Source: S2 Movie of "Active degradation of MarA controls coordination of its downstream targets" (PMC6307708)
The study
MarA is an Escherichia coli transcription factor that activates stress response genes and is normally degraded by Lon protease (half-life about 1-3 min). The authors alter its half-life and use time-lapse microscopy and modelling to study MarA and two downstream genes in single cells.

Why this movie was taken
It shows the wild type MarA case; a companion movie shows a MarA-CFP fusion protected from degradation. Panel A: a microcolony on an agarose pad, phase contrast (grey) with CFP (cyan). CFP is made from the marA promoter (PmarA) and carries an ssrA tag that shortens its half-life, so it reports marA promoter activity, not MarA protein itself. Panel B: CFP fluorescence (arbitrary units) of each cell against time (axis 0-300 min). Images were taken every 3 min at 100x, no scale bar. Unsure: whether MarA comes from its native locus or from an IPTG-inducible PlacUV5 plasmid; the text suggests the latter.

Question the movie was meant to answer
How does reporter level in individual cells behave over time as a microcolony grows from its founder?

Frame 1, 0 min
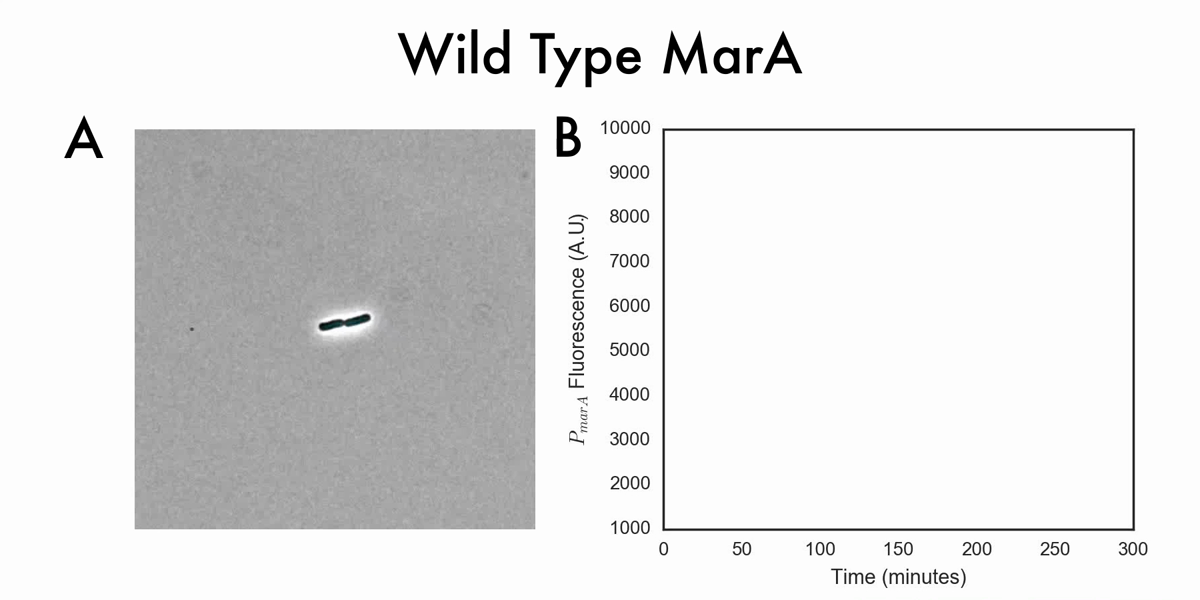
The founder is an E. coli rod finishing or just past division: two halves of similar length lie end to end, joined or just separated at a deep midcell constriction. Phase contrast cannot show whether the septum has sealed, so this is either one late predivisional cell or two sister cells that have not yet moved apart. Either way, the halves recently shared one cytoplasm and should start with similar protein contents.

MarA is a transcription factor that, in other work, binds marbox sites upstream of stress genes and of its own promoter, which MarR represses. Lon normally destroys MarA within minutes, so its level should follow recent synthesis, and bursts of expression should fade quickly rather than pass down the lineage. Here MarA may come from an inducible plasmid or from its own locus. CFP reports PmarA activity; in this group's earlier reporter it sat on a plasmid whose marA promoter lacked the MarR sites but kept the MarA site (PMC4725842), and this one may be the same. Its ssrA tag directs it to proteases, chiefly ClpXP, so its level reflects the balance of synthesis against degradation and dilution by growth, delayed by fluorophore maturation.

The experiment asks whether promoter output stays uniform among descendants or fluctuates from cell to cell. Both halves now show only a faint CFP signal, suggesting low PmarA output, with no obvious difference between them. No trace is plotted yet, so this single time point cannot reveal dynamics.

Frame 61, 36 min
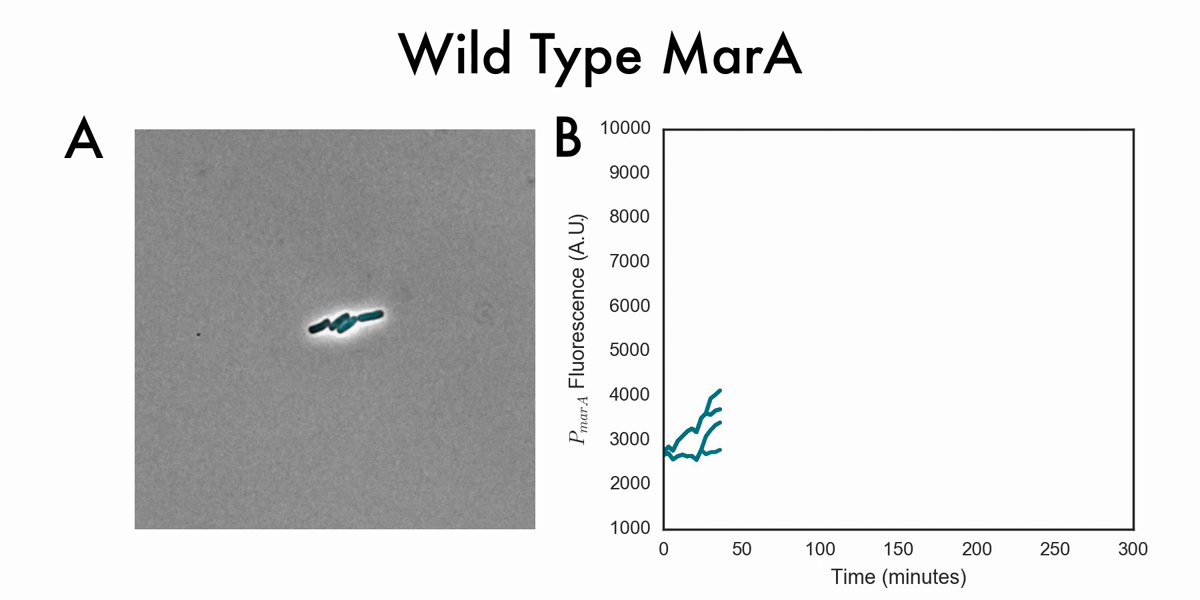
The two halves behave as separate sisters, each tracked from the start. They lengthen only about 1.5-fold before constricting by about 18 min and dividing at roughly 24-27 min, and each half was longer at the start than the daughters are at birth. So they were probably already about a third of the way through a cycle, and cell length doubles in about 40 min. The four granddaughters first lie in a chain; by 30 min the two inner cells have slid side by side, probably because continued elongation buckles the chain.

PmarA output is already splitting. The sisters start near 2,700 units, but one climbs to about 3,200 by 18 min while the other stays flat. After division the first lineage reaches about 4,100 and 3,700, while in the second one daughter rises to about 3,400 and the other stays near 2,800. CFP does not halve at division, so the trace probably measures concentration.

Because the sisters start out similar and diverge gradually before they touch side by side, unequal sharing of CFP is an unlikely main cause. Uneven promoter firing is likelier, perhaps from differing MarA levels or plasmid copy number, though uneven proteolysis is possible. The later rise in the second lineage is less secure, because an inner daughter there now lies against the brightest cell and may pick up its glow. The overall rise could also reflect adjustment to the pad.

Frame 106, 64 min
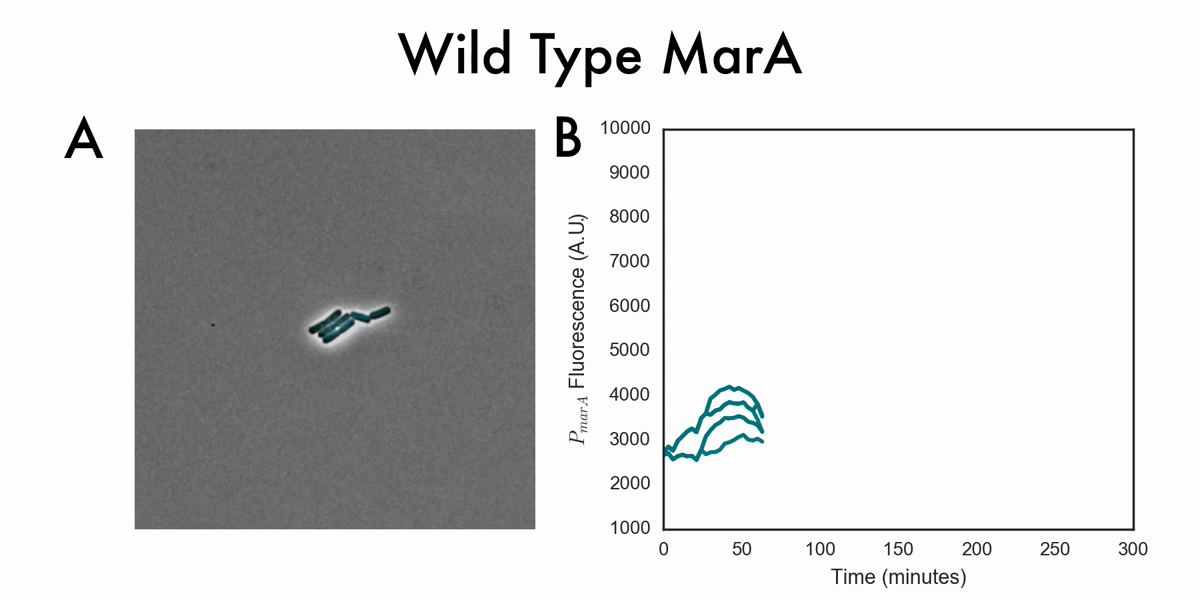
PmarA output stops rising and falls in all four lineages, so the early difference between the sisters is fading instead of locking in. The traces level off at about 42-52 min (near 4,200, 3,850, 3,550 and 3,100), then bend down, and the spread shrinks from about 1,300 units to about 600. The highest cells lose most and the lowest barely drops, as expected if synthesis slows while degradation and dilution remove CFP in proportion to its level. The fall is modest despite the ssrA tag, so the promoter is probably still firing. Quickly degraded MarA would allow this short memory, but does not prove it. Because all lineages turn together, a shared cause such as adaptation to the pad, or an illumination or focus drift, is also possible.

The outermost cell next to the paired inner cells constricts by 50 min and divides by about 55 min, and its daughters then kink apart. The other three keep elongating side by side without clear separation, so division cycles are losing synchrony.

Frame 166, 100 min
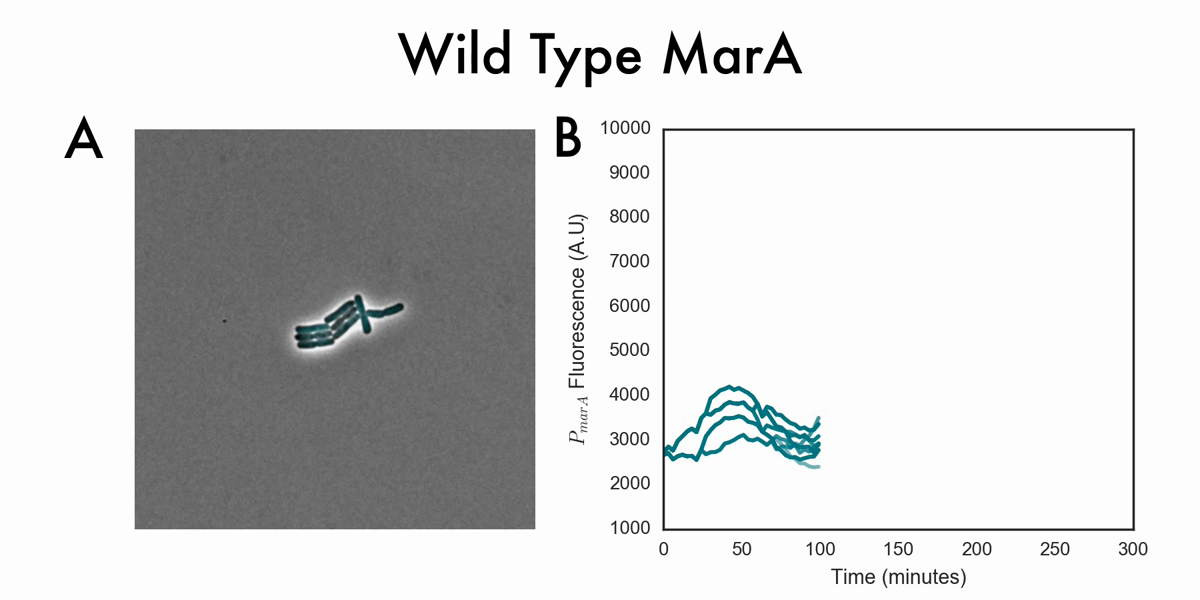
PmarA output keeps drifting down toward its starting level, then turns slightly upward in several cells. The traces sink to about 2,400-3,200 units by 94 min; by 100 min the highest reaches about 3,500 while the lowest stays near 2,400. The spread has reopened to about 1,100 units, so the convergence I noted at 64 min was temporary. In the colony the middle rod of the inner file has become clearly dimmer than the rods on either side. Renewed, uneven promoter firing could explain this, though an upturn shared by several cells over so few images could also be a focus or illumination shift.

The top trace loses only about 15% between 67 and 94 min. Colony area doubles about every 43 min, so dilution alone should remove about a third in that time. CFP synthesis therefore probably continues, unless autofluorescence supplies much of the baseline.

The three side-by-side cells divide between about 73 and 88 min, making two staggered files of three. Their cycles took about 45-60 min, against about 30 min for the outermost cell, while the colony as a whole kept growing at a steady rate. So division timing varies from cell to cell without a general slowdown. Elongation has probably pushed the neighbouring cell crosswise.

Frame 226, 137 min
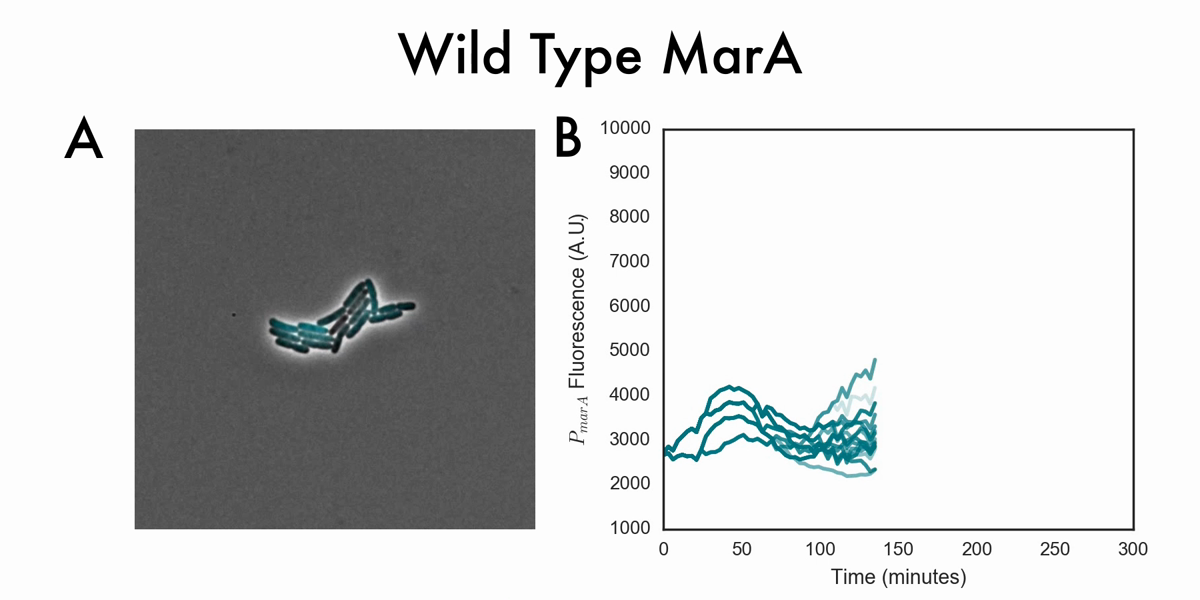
PmarA output is now diverging strongly, with a few cells raising expression while the rest stay near baseline. One lineage climbs from about 3,500 units at 100 min to 4,800, and a second reaches roughly 4,200. Most stay between 2,700 and 3,800, while the lowest slips to about 2,200 and barely recovers, so the spread grows to about 2,500 units. Brighter rods touch much dimmer ones in the middle of the colony, and traces move in opposite directions. The dimmest of these is a daughter of the dim middle rod of the inner file, born at about 105 min, and it has lost nearly all visible CFP. This makes the shared focus or illumination shift I raised at 100 min an unlikely explanation; cell-to-cell differences in promoter firing fit better.

The high and low outputs last for tens of minutes, longer than MarA's lifetime. Slower sources, such as plasmid copy number or residual CFP, may therefore prolong them, though repeated bursts could too.

The outermost and crosswise cells divide at about 103-109 min and their daughters swing alongside neighbours. The end file splits over the same period, between about 100 and 118 min, so growth continues while output diverges.

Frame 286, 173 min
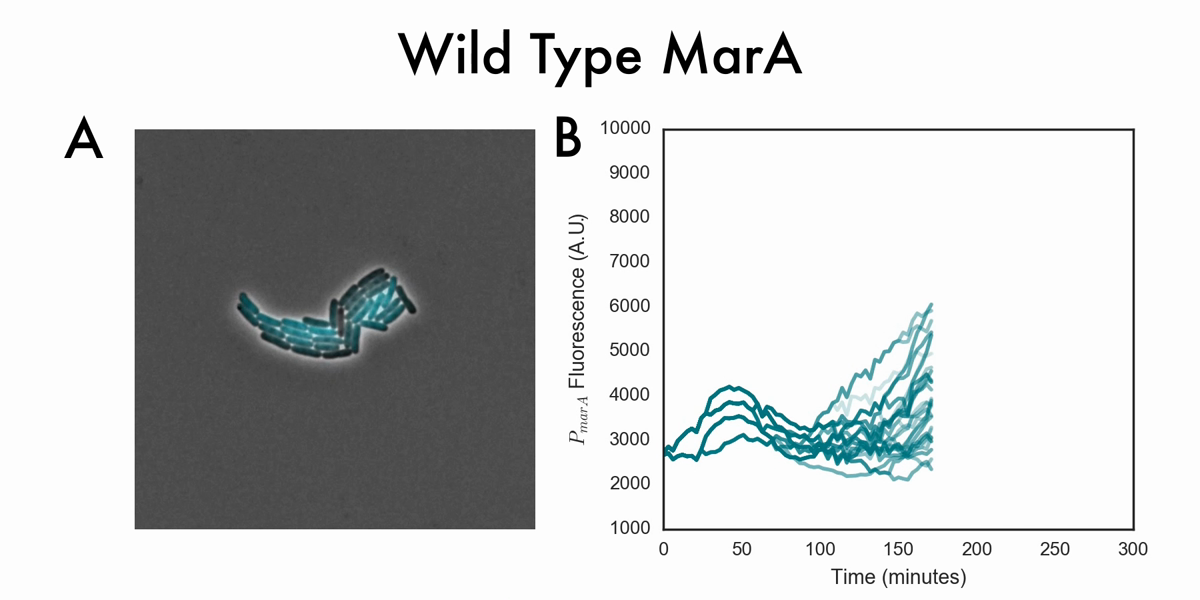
Raised PmarA output has spread from a few cells to much of the colony interior, while other cells stay near baseline. The highest trace reaches about 6,000 units and several others 5,000-5,700, but the lowest remain near 2,400, widening the spread to about 3,600 units. Many traces look as if they steepen together after about 155 min, but several first drop to shared values at about 156 min and then fan out, so brief loss of cell identity probably exaggerates that turn. The rise itself is visible in the rods, where interior signal nearly doubles between about 145 and 173 min.

The top lineage has climbed since about 95 min. When its trace splits at about 152 min, both branches start near 5,200-5,400 and keep rising, so daughters probably inherit the high output. That is hard to explain by one short MarA burst; sustained synthesis, perhaps through plasmid copy number or positive feedback, fits better.

The rise also depends on position: rods along the colony edge barely brighten while those inside the files do. Crowding or changing nutrients could act there, and glow from neighbours may add signal, but a dark rod wedged in the crowded bend shows that packing alone does not set output.

Cells keep dividing, lengthening the curved file and filling the gap in the opposite cluster.

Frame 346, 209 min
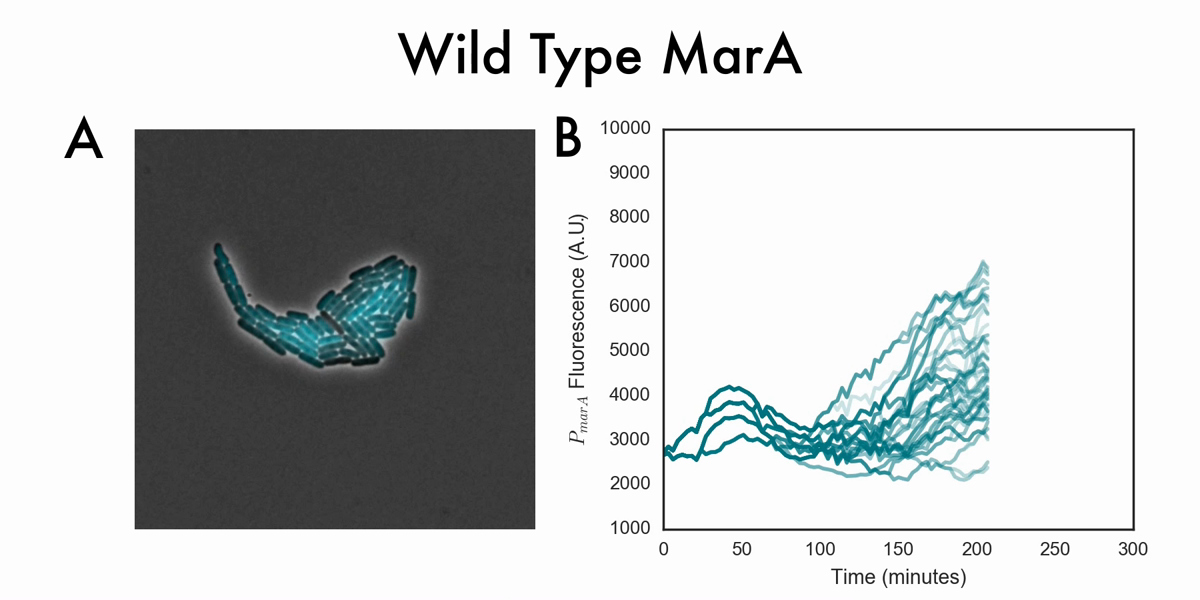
Most of the colony now shows raised PmarA output, while a small minority stays low. The bulk of traces shifts upward to about 3,000-6,500 units. The highest pause near 6,300 at about 180-195 min, then reach about 7,000, so even the strongest producers rise in steps. That pause could mean synthesis briefly balanced loss.

The lowest traces stay near 2,100-2,500 units, leaving a gap below the rest and widening the spread to about 4,500 units. Low output takes two forms in the colony. A dark rod on the outer edge of the bend divides at about 175-183 min into two daughters that both stay dark, so weak output, like high output, can persist through division. The dark rod at the junction between the two clusters instead lengthens by only about a tenth over the interval and does not divide. Slow growth should dilute its CFP less, so its darkness points to little synthesis; it may be unhealthy or have lost its reporter plasmid. Because brighter cells surround it, neighbour glow or local crowding cannot explain all the variation. Plasmid copy number or another slow cell-specific factor is a plausible cause for the dividing dark rods.

Rods at the edge and along the thin outer chain still look dimmer than those inside, so position or glow may contribute. Growth lengthens that chain and packs the two clusters together at the bend.

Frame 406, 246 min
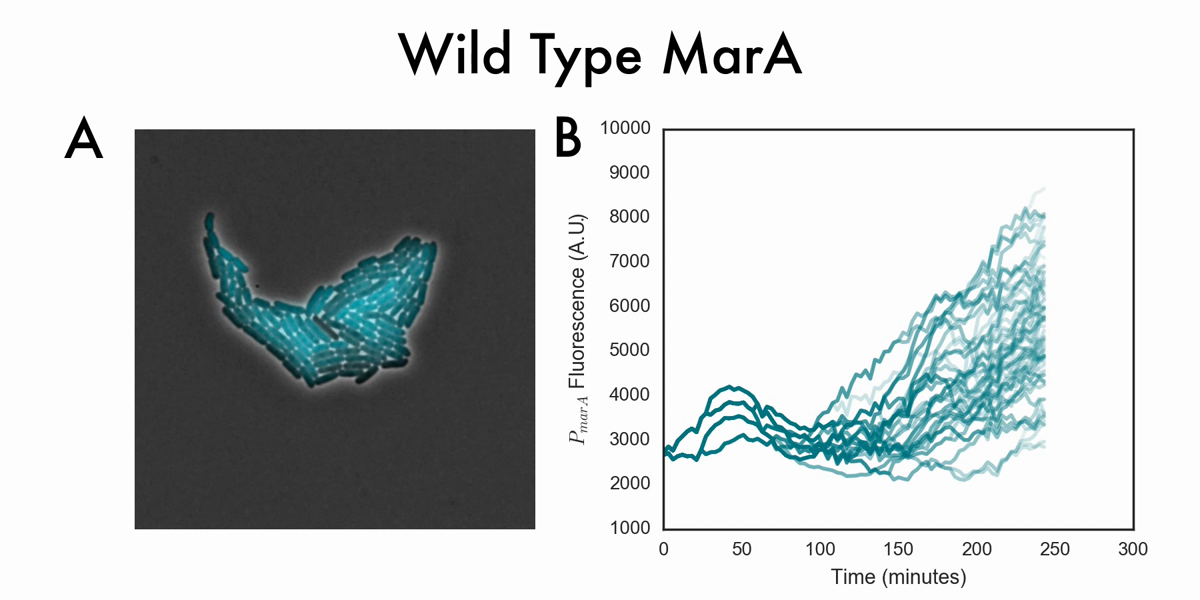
PmarA output keeps rising across the colony, and even the weakest traces now move upward. The strongest cells climb from about 7,000 units to 8,000 by about 228 min, then mostly level off, although one faint new branch reaches about 8,700. The lowest traces rise from about 2,100-2,500 to roughly 2,900.

The absolute spread therefore widens to nearly 6,000 units, but the highest-to-lowest ratio stays near threefold. That suggests a shared factor is raising signal on top of differences that persist between cells. Slower dilution is too small to be the whole cause: colony doubling lengthens only to about 50 min from about 43 min before. The rod at the cluster junction stays much the darkest among bright neighbours and still has not divided, yet it too brightens a little. Because it makes so little CFP, light from its neighbours probably supplies much of that gain, and may lift the weakest traces as well. On the outer edge, the two dark sisters have divided again by about 219 min into four dark rods, so their low output has outlasted two divisions.

The whole colony dims by about a tenth for one image near 213 min and then recovers, so the smallest jumps there are probably illumination or focus. Larger ones are probably mistaken cell identities; neither should be read as bursts.

Growth in the thin outer chain buckles it: one rod kicks out sideways by 228 min and lies against its neighbours by 246 min.

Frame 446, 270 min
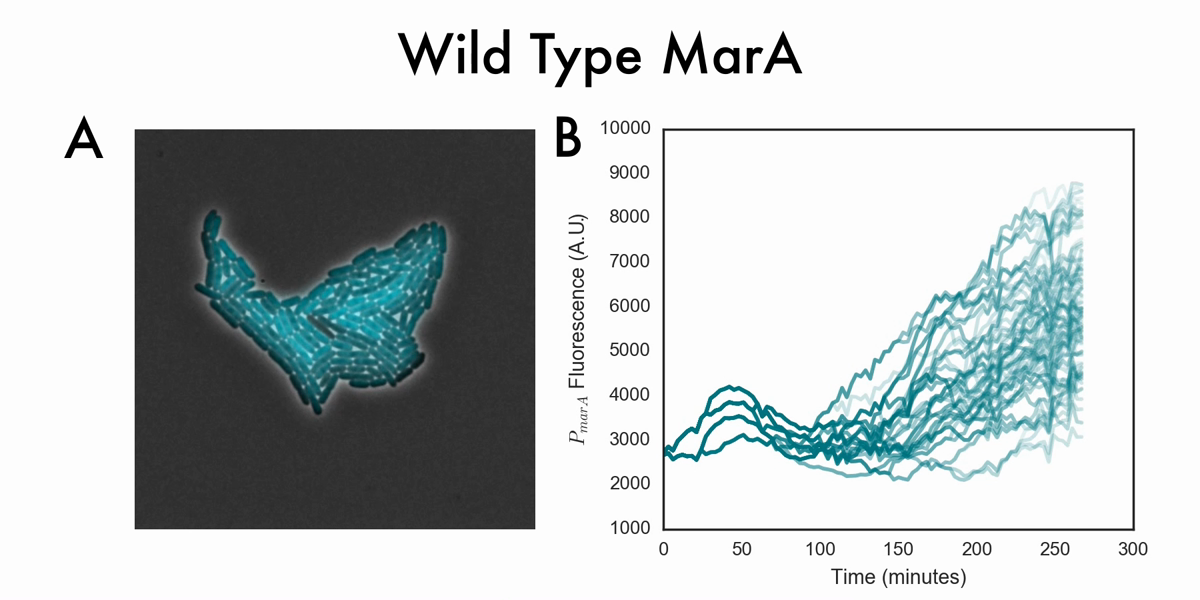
PmarA output is levelling off in the strongest cells while differences between cells remain. The top traces reach only about 8,000-8,800 units, little above their 246 min level, and the weakest sit near 3,000-3,400, so the ratio stays just under threefold. In the brightest cells CFP synthesis is probably now close to balanced by proteolysis and growth dilution. The junction rod is still dark among bright neighbours and has never divided since its birth at about 105 min, while the colony has doubled more than three times. Its low signal is thus one slow-growing cell's state, not a lineage's.

Many traces drop together near 248 min, some by thousands of units, and recover within one or two images. The colony itself dims by only about a tenth at that moment and then recovers. Dilution and degradation cannot remove and replace CFP that fast, so a brief focus or illumination shift probably explains the small part and mistaken cell identities the large drops, not a burst. Traces scramble again near 261 min.

Growth continues a little more slowly, with colony area doubling in about 55 min. Files at the outer bend push out into a lengthening point, and rods at the base of the thin chain splay outward, probably as elongation pressure makes crowded files slide and buckle.

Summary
MarA activates stress genes and, in other work, its own promoter, while Lon quickly removes it. Here ssrA-tagged CFP reports PmarA output as a balance of synthesis against proteolysis and growth dilution. Two sister cells start near 2,700 units. Their descendants rise together but unevenly to about 3,100-4,200 at 42-52 min, then sink to about 2,400-3,200 by 94 min. From about 100 min a few lineages climb, and by 137 min bright rods touch dim ones. From about 145 min the rise spreads through the colony interior, reaching about 7,000 units at 209 min while a minority stays near 2,100-2,500. By 270 min the top cells level off near 8,000-8,800 and the weakest sit near 3,000-3,400. Some differences outlast a division, so slow sources such as plasmid copy number or feedback probably add to promoter noise. Colony area doubles about every 43 min until about 155 min, then slows to about 55 min by the end. Division loses synchrony, and elongating files slide, buckle and pack into a bent colony.

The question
The movie answers this partly. Reporter level does not stay constant: it pulses early, dips, then climbs in most lineages while cells fan out. The spread is about 600 units at 64 min, 2,500 at 137 min, 4,500 at 209 min, and over 5,000 at 270 min. Relative differences grow to about threefold by 209 min, then hold roughly steady. Traces cross and shift over tens of minutes, yet some high and low states persist through division.

The cause stays open. CFP is not MarA, this is one colony, and neighbour glow may add signal. Traces that merge and fan out near 156, 213, 248 and 261 min are probably tracking errors, with small illumination or focus dips at 213 and 248 min. In earlier work a PmarA reporter still fluctuated without marRAB (PMC4725842), so the fluctuations need not all come from MarA. In the companion fusion movie cells at equal depth in the colony differ less, as expected if a longer-lived MarA smooths output, but that signal is the MarA fusion itself, not a promoter reporter.

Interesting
1. One rod at the cluster junction, born at about 105 min, stays dark and never divides through 270 min, lengthening slowly while the colony doubles more than three times. Slow growth should concentrate CFP, so it probably makes very little; it may be unhealthy or have lost its reporter plasmid. A separate dark rod at the outer edge divides twice, at about 180 and 219 min, into four dark rods, which is better evidence for an inherited low state. I am confident of both observations, not of the causes. Test: a second constitutive marker on the same plasmid, a viability stain, and a chromosomal reporter.

2. The late rise is mostly in the interior: edge rods brighten little while interior rods more than double. The companion colony shows the same edge-to-interior gradient, so position or optics, not only wild type MarA, probably contributes. Even the dark junction rod gains some signal, which suggests glow. Slower dilution, at most about 30% by the end, is too small alone. Confidence is good for the pattern, low for the cause. Test: a constitutive CFP-ssrA control, and a microfluidic channel with constant medium and separated cells.

3. The early pulse rises through the first divisions (24-27 min) and falls by 94 min while colony growth rate hardly changes. Faster dilution therefore cannot easily explain the fall; adaptation to the pad might, although the companion shows no similar early rise. Confidence is low, with so few cells. Test: pre-condition cells on agarose and follow many founders.

